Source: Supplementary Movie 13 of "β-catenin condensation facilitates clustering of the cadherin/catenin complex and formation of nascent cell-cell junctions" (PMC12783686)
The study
The authors ask whether the ability of β-catenin, a core component of the cadherin cell-cell adhesion complex, to form condensates through its disordered N- and C-terminal regions (IDRs) matters for how the complex is organised and for how cells make new contacts. They compare wild-type β-catenin with IDR mutants.

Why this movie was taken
It is one of a set following new contacts between sparsely seeded MDCK (dog kidney epithelial) cells. Endogenous β-catenin is knocked out and replaced with mScarlet-tagged β-catenin IDRs*, in which aromatic amino acids in both IDRs are mutated to impair condensate formation. Single panel, live spinning-disc confocal, one channel: mScarlet-β-catenin intensity in the Fire colour table (dark blue/purple low, through red and orange, to yellow/white high). The printed clock is hours:minutes:seconds since initial contact formation, from 00:00:00 to 02:40:00 over 81 frames (about 2 min apart). Scale bar 10 µm.

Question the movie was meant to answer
When cells expressing this mutant meet, how is β-catenin distributed at the contact sites over time, and what becomes of the contacts?

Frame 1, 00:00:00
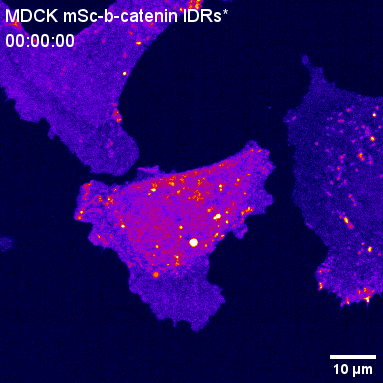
Isolated MDCK cells are crawling with broad lamellipodia and are about to test whether they can build a junction. Normally, E-cadherins on opposing membranes bind in trans when protrusions touch. β-catenin, bound to the cadherin tail, recruits α-catenin and so links the complex to actin. Clusters then accumulate and the contact widens as actomyosin and Arp2/3-driven protrusion remodel its edges. Here the only β-catenin carries IDRs with mutated aromatic residues but should keep its armadillo repeats, the cadherin-binding part, so the test is whether weakened condensation changes clustering and contact growth.

No junction exists yet: the upper cell's smooth, rounded lamellipodium faces the central cell across a gap of only about 1 µm, and a small ruffle on the central cell reaches toward it. Neither facing edge carries a continuous band of β-catenin, although clock zero is set as initial contact; a thin or out-of-plane touch could be missed. The mutant protein is mostly diffuse, with scattered puncta that are probably endocytic or secretory vesicles carrying cadherin, or small membrane clusters, so impaired condensation does not mean no puncta. The central cell is brighter, probably from higher expression or greater thickness, so intensities should be compared within cells. A third cell, to one side, is still separate.

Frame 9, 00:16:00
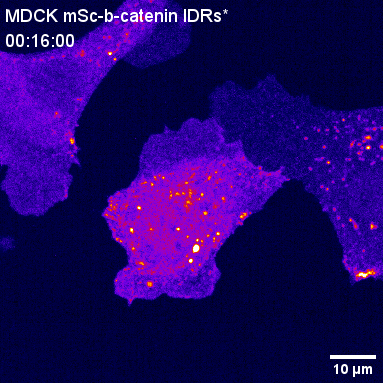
The central cell loses its first contact and begins a second. At 2 min the upper cell's narrow tip meets the ruffle on the central cell, and by 6 min a thin, β-catenin-rich tip at the central cell's corner touches the upper cell. This spot, probably a small cadherin-catenin cluster, though it could be a folded or retracting fibre, lasts to about 8 min. By 10 min the cells have parted by about 4 µm, and by 16 min about 8 µm separates them. The mutant protein can therefore still concentrate locally, but the contact never widened. Probably too few complexes were coupled to actin to resist retraction, although brief touches also fail in normal cells.

Meanwhile the central cell withdraws its lower lamellipodium and spreads a new one from its upper edge. The neighbouring third cell reaches it by 4–6 min, a narrow gap reopens between them at 8–10 min, they touch again at 12 min, and by 14–16 min they meet along some 15 µm. Only faint puncta mark this interface, with no continuous band, so their membranes abut or overlap without clear β-catenin enrichment.

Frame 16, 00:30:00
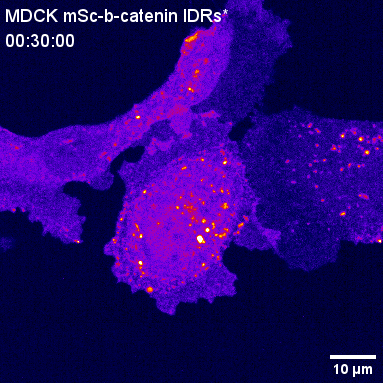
The cells keep making contacts without consolidating them. The central cell's contact with the third cell shrinks at 18 min and by 20–22 min has opened into a gap, spanned at first by a thin bridge. Lamellipodia from both sides then close it, and by 30 min the two cells meet along roughly 20 µm, overlapping at the lower end. β-catenin still forms no continuous band there, only scattered puncta near the central cell's margin. Protrusion can therefore regrow this contact area without clear catenin enrichment.

The upper cell, which had parted from the central one, shifts back and advances a broad lamellipodium. The two meet again by 22 min, where a tongue of the central cell overlaps that lamellipodium in a small brighter patch, and by 28–30 min the sheets overlap broadly, with holes between them. The same lamellipodium also touches the third cell from about 26 min. The patches brightening here are broad and irregular, so stacked or ruffled membranes could account for them; early cadherin–catenin recruitment remains possible. The brightest new streak lies on the upper cell's free, far edge, probably where membrane is folding or retracting, so local brightness alone does not identify a junction.

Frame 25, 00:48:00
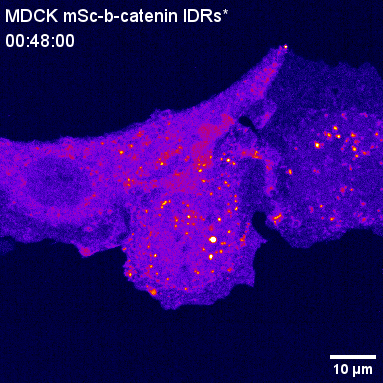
The upper and central cells now hold a contact that widens instead of parting, but their β-catenin does not gather into a junctional line. The central cell's upper margin ruffles against the upper cell at 32 min. By 36 min the cells meet broadly, and by 48 min the last notch between them has closed. The mutant protein forms a hazy zone with scattered puncta, at most about 1.3 times as bright as either cell body, and the cell border is hard to trace. A thin margin of one cell lying over or under the other would add about this much signal, so overlap probably explains the haze better than cadherin–catenin clustering. Broad contact can therefore last at least 12 min here without compact enrichment, perhaps sustained by protrusion and weak adhesion.

The third cell's contact remains unstable: gaps flank it by 40–42 min, then the cells overlap again by 48 min, although a gap persists below. An arc of brighter signal there could be a ruffled lamellipodial edge or early recruitment. The upper cell's broad front meanwhile narrows to a tapered arm, which the third cell's advancing lamellipodium reaches by 48 min.

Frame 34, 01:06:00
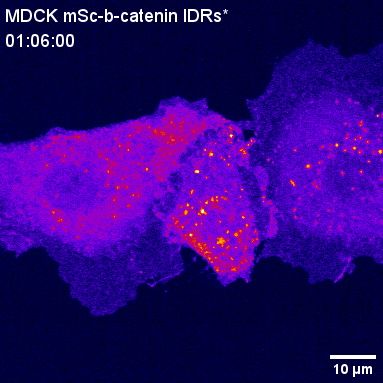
The cells pull hard on their contacts, and the mutant adhesions yield. By 52 min the central cell has withdrawn its flank from over or against the upper cell's lower lamellipodium. It narrows from about 30 to 20 µm and leaves retraction fibres that are clearest at 56 min. Between 54 and 56 min the upper cell's tapered arm, lying along the third cell, recoils by some 20 µm, trailing thin strands. This speed suggests stored actomyosin tension released when attachment to substrate, neighbour or both failed. The upper–central contact is only partly lost: an oblique stretch between these cells survives, still without a β-catenin line.

β-catenin brightens most along the central cell's withdrawing edge and stays bright where that edge becomes free, so thickening and membrane folding probably explain it better than junctional clustering. Protrusion then resumes: the upper and third cells spread new lamellipodia, while the central and third cells meet through discontinuous, ruffle-like strips.

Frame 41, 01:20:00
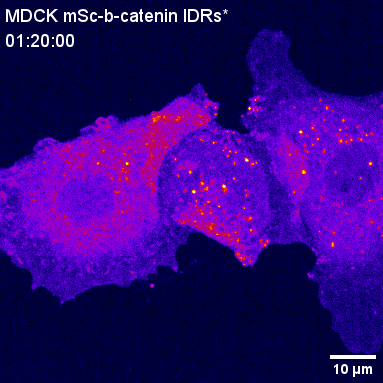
The central cell respreads between its neighbours, restoring broad contact without building a clear β-catenin line. Its ragged, narrowed body rounds out to about 25 µm across, and by 76 min thin, smooth-edged lamellipodium abuts or overlaps both flanks. The border with the upper cell remains weakly marked. Along the third cell, a broad, sharp-edged bright patch at 72–74 min narrows to a stripe around 76–78 min and widens again by 80 min. Its brightness at 72 min is close to the sum of one lamellipodium and the third cell's body, so an overlap that shrinks and regrows fits better than a maturing junction, though transient recruitment remains possible.

The upper and third cells also touch above the central cell, enclosing a small hole by 70–72 min. This bridge then fails, leaving about 5 µm between them by 80 min. Puncta remain on both facing edges: perhaps cadherin–catenin clusters pulled apart, or vesicles and membrane folds.

The upper cell's lower lamellipodium retracts, re-extends by 76 min and withdraws again, while the third cell spreads long protrusions elsewhere. Mutant-expressing cells thus stay highly protrusive; weak consolidation, rather than lack of encounters, probably limits their contacts.

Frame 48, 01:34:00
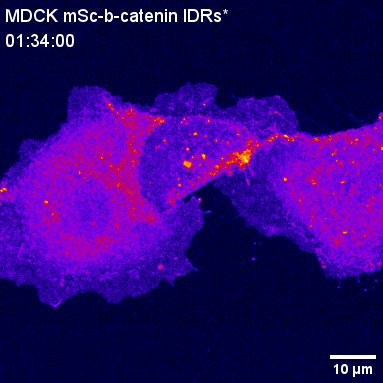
The central and third cells overlap further and then pull apart over most of their shared flank, so this contact again fails to consolidate. Their patch of doubled signal broadens to 84 min. Between 84 and 90 min the central cell's lower corner retracts about 15 µm, trailing fibres over the third cell's lamellipodium. By 94 min the third cell's body has also withdrawn and its long upper protrusion has collapsed. A contact once some 25 µm long is reduced to a narrow upper bridge, plus some overlap with that thin lamellipodium.

Mutant β-catenin concentrates strongly at the retracting corner from 90 min and in a thin band along the bridge. Clusters under actomyosin tension are possible here, but the signal is continuous with free edges, so membrane bunching probably contributes much of it.

The upper cell's border with the central cell persists, again without a distinct β-catenin line, while new lamellipodia spread from their outer margins.

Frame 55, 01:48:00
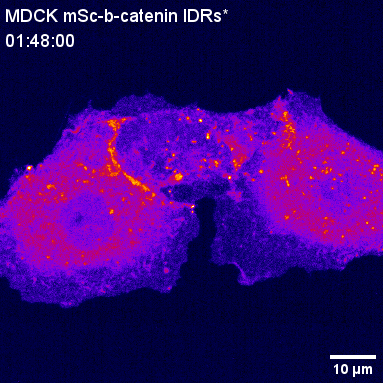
The upper and central cells now concentrate mutant β-catenin into a line along their shared border, the clearest junction-like arrangement so far. Their broad, hazy bright zone narrows through 1:40, and between 1:44 and 1:48 a thin, curved, somewhat uneven stripe some 20 µm long emerges. Withdrawal of overlapping membrane probably brought the two edges together, letting cadherin–catenin complexes gather in trans. A folded or stacked edge could look similar, so persistence will be telling. If the line is junctional, the IDR mutations delay or weaken enrichment rather than abolish it.

The central cell also respreads: the bright patch at its retracted corner breaks up into puncta as new thin lamellipodium extends from that margin. This favours membrane bunching as a major source of that signal. The third cell advances too, rebuilding broad contact from the narrow bridge and largely closing the gap below. Its overlap with the central cell carries only a short, patchy band, about 8 µm long, so consolidation there lags behind contact area.

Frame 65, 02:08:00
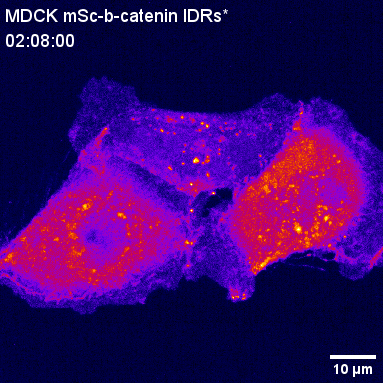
The upper and central cells lose the junction-like β-catenin line while staying in contact, so this enrichment was transient. The line peaks at 1:50, running more than 20 µm, thins by 1:54 and is gone from most of the border by 1:58. If it was junctional, its complexes probably dispersed or were internalised instead of stabilising; loss of a membrane fold would look similar. From 2:04 a fainter line, about 10–12 µm long, follows the central cell's margin, separated from the upper cell's body by a strip of thin lamellipodium. It could be weak clustering or the central cell's own folded edge. The short streak at the border's outer end may also be a fold.

At the central–third border, the patchy band compacts by 1:52–1:56 into a bright arc about 10 µm long and roughly twice as bright as its flanks, then disperses to one spot by 2:02, leaving only a short streak at 2:08. So this border too can concentrate the mutant protein, briefly and over a short stretch. Meanwhile the third cell's far flank retracts, leaving fibres by 2:04–2:06, and its whole body brightens as it becomes more compact, which fits thickening better than new β-catenin.

Below the central cell, lamellipodia of the upper and third cells meet, enclosing a hole about 7 µm wide. Their new interface, some 15 µm long, carries separate puncta, perhaps early cadherin–catenin clusters, but no continuous line.

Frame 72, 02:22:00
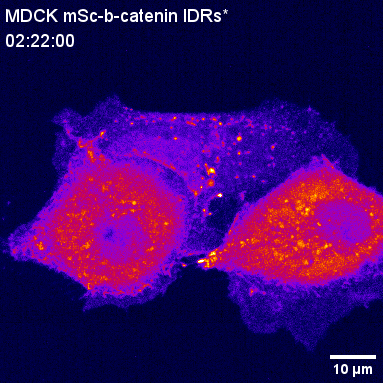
The third cell pulls away from the upper cell, and their new interface fails before its puncta join into a line. The third cell shifts its nucleus outward and spreads broad, ruffling lamellipodium, first from its outer corner at 2:10–2:12 and then along its lower side, while its edge facing the upper cell tapers. By 2:20 the contact is a narrow, bright point, and by 2:22 only thin strands span roughly 5 µm. Puncta on the third cell's free tip at 2:08–2:12 are followed at 2:14 by a bright cluster some 13 µm away, beside the upper cell, at the foot of their interface. Whether it is the same material carried on an advancing lobe or a new cluster cannot be told. It stays at the contact to 2:20 and ends on the third cell's retracting tip, so clusters under tension and membrane bunching both remain possible.

The upper and central cells, by contrast, stay joined. The faint line along the central cell's curved margin sharpens at 2:18–2:22, reaching about 14 µm and half again as bright as its brighter flank. Enrichment there thus strengthens again after the first line dispersed. A folded central-cell edge could still produce it.

The central cell spreads thin lamellipodium beside the departing third cell; their oblique border remains broad but has no continuous β-catenin line.

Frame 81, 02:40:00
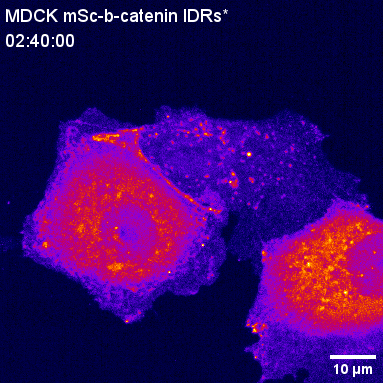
The upper cell, now the bright rounded cell flanking the dim central one, again builds a long β-catenin line at their shared border, while the third cell completes its separation from it. The upper cell's overlap with the central cell clears from about 2:32. By 2:34–2:36 a thin line runs along the step between their signals, strengthening to about 23 µm at 2:40, as long as the line at 1:50 but no brighter. Edge-to-edge alignment probably lets cadherin–catenin complexes gather in trans, so the mutant IDRs do not abolish enrichment. A folded margin remains possible, especially in the bright wedge at its outer end, and a few minutes' persistence does not establish stability.

The third cell's tip recoils roughly 10 µm between 2:22 and 2:24, suggesting tension release. Its bright cluster travels with the tip, then largely disperses by 2:28 as the strands fade. Its border with the central cell stays broad but unlined. Thus contacts recur, but consolidation is late and uneven; whether wild-type cells do better needs the matched movies.

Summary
MDCK cells find one another with lamellipodia. A contact normally matures as cadherin–catenin clusters couple to actin and resist retraction. Here, cells with IDR-mutant β-catenin met readily but consolidated late and unevenly. The central and upper cells touched from 2 min, with a β-catenin-rich spot at about 6 to 8 min, then moved about 8 µm apart. They met again by 22 min and overlapped broadly by 36–48 min, marked mainly by haze and puncta. Much of this border gave way around 52–56 min, when the upper cell's arm recoiled about 20 µm, probably releasing actomyosin tension. The cells respread by 1:20. A junction-like line formed between them at 1:46–1:48, ran more than 20 µm at 1:50 and broke up around 1:58. A fainter line followed the central cell's margin from 2:04 and sharpened by 2:18–2:22, and a line of about 23 µm stood there at 2:40. The third cell repeatedly gained and lost contact with the central cell; a bright arc about 10 µm long lasted there only around 1:52–1:56. Its interface with the upper cell formed by 2:08 and failed by 2:22.

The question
The movie answers this partly. Mutant β-catenin is mostly diffuse or punctate at contacts, with broad unlined borders at 0:48 and 1:20. Bright patches often continue onto free or retracting edges or match the sum of two overlapped sheets, so overlap and membrane bunching explain many of them. Enrichment is possible: at 1:48–1:50 the line is about 1.6 times as bright as its brighter flank, although a folded margin remains an alternative. Contacts shrink, part and reform; one border ends with a line, the central–third border ends broad but unlined, and the upper–third contact is lost. In two wild-type movies of the same set, β-catenin begins to line the contact by 18 min and reaches roughly twice its flanks by about 30 min; one wild-type contact keeps a line, through episodes of overlap, to the end at 2:09. The mutant line is thus later, weaker and less lasting, as expected if the IDRs help complexes cluster. A few cells of each kind cannot show that the mutations cause every failure. Plakoglobin can also occupy the E-cadherin tail and bind α-catenin (PMC5458283), so some adhesion may be invisible here.

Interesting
First, the β-catenin line emerges as overlapping membrane withdraws (1:40–1:48 and 2:32–2:40). Edge-to-edge alignment may permit trans clustering. Confidence is moderate for the association and low for cause. Label the two cells' membranes differently, image in 3D with E-cadherin, and inhibit Arp2/3 to alter overlap.

Second, a bright cluster sits at the foot of the upper–third contact from 2:14, travels with the third cell's recoiling tip (2:22–2:24) and largely disperses by 2:28. It could be a tension-dependent adhesion that loses its partner, or bunched membrane. Confidence is low. Compare mutant β-catenin with a membrane marker and α-catenin, and sever the strands by laser.

Third, body brightness changes in opposite directions: between 0:00 and 2:40 the upper cell roughly doubles and the third rises about fivefold, while the central cell, brightest at first, falls by half as it spreads thin. The outer nuclei come to look darker than their cytoplasm. Changing cell thickness is the likeliest cause; a shift of focal plane or accumulation of a cytoplasmic pool is possible. Confidence is high for the changes, low for cause. Normalise to a volume marker in z-stacks and measure turnover and nuclear exchange.

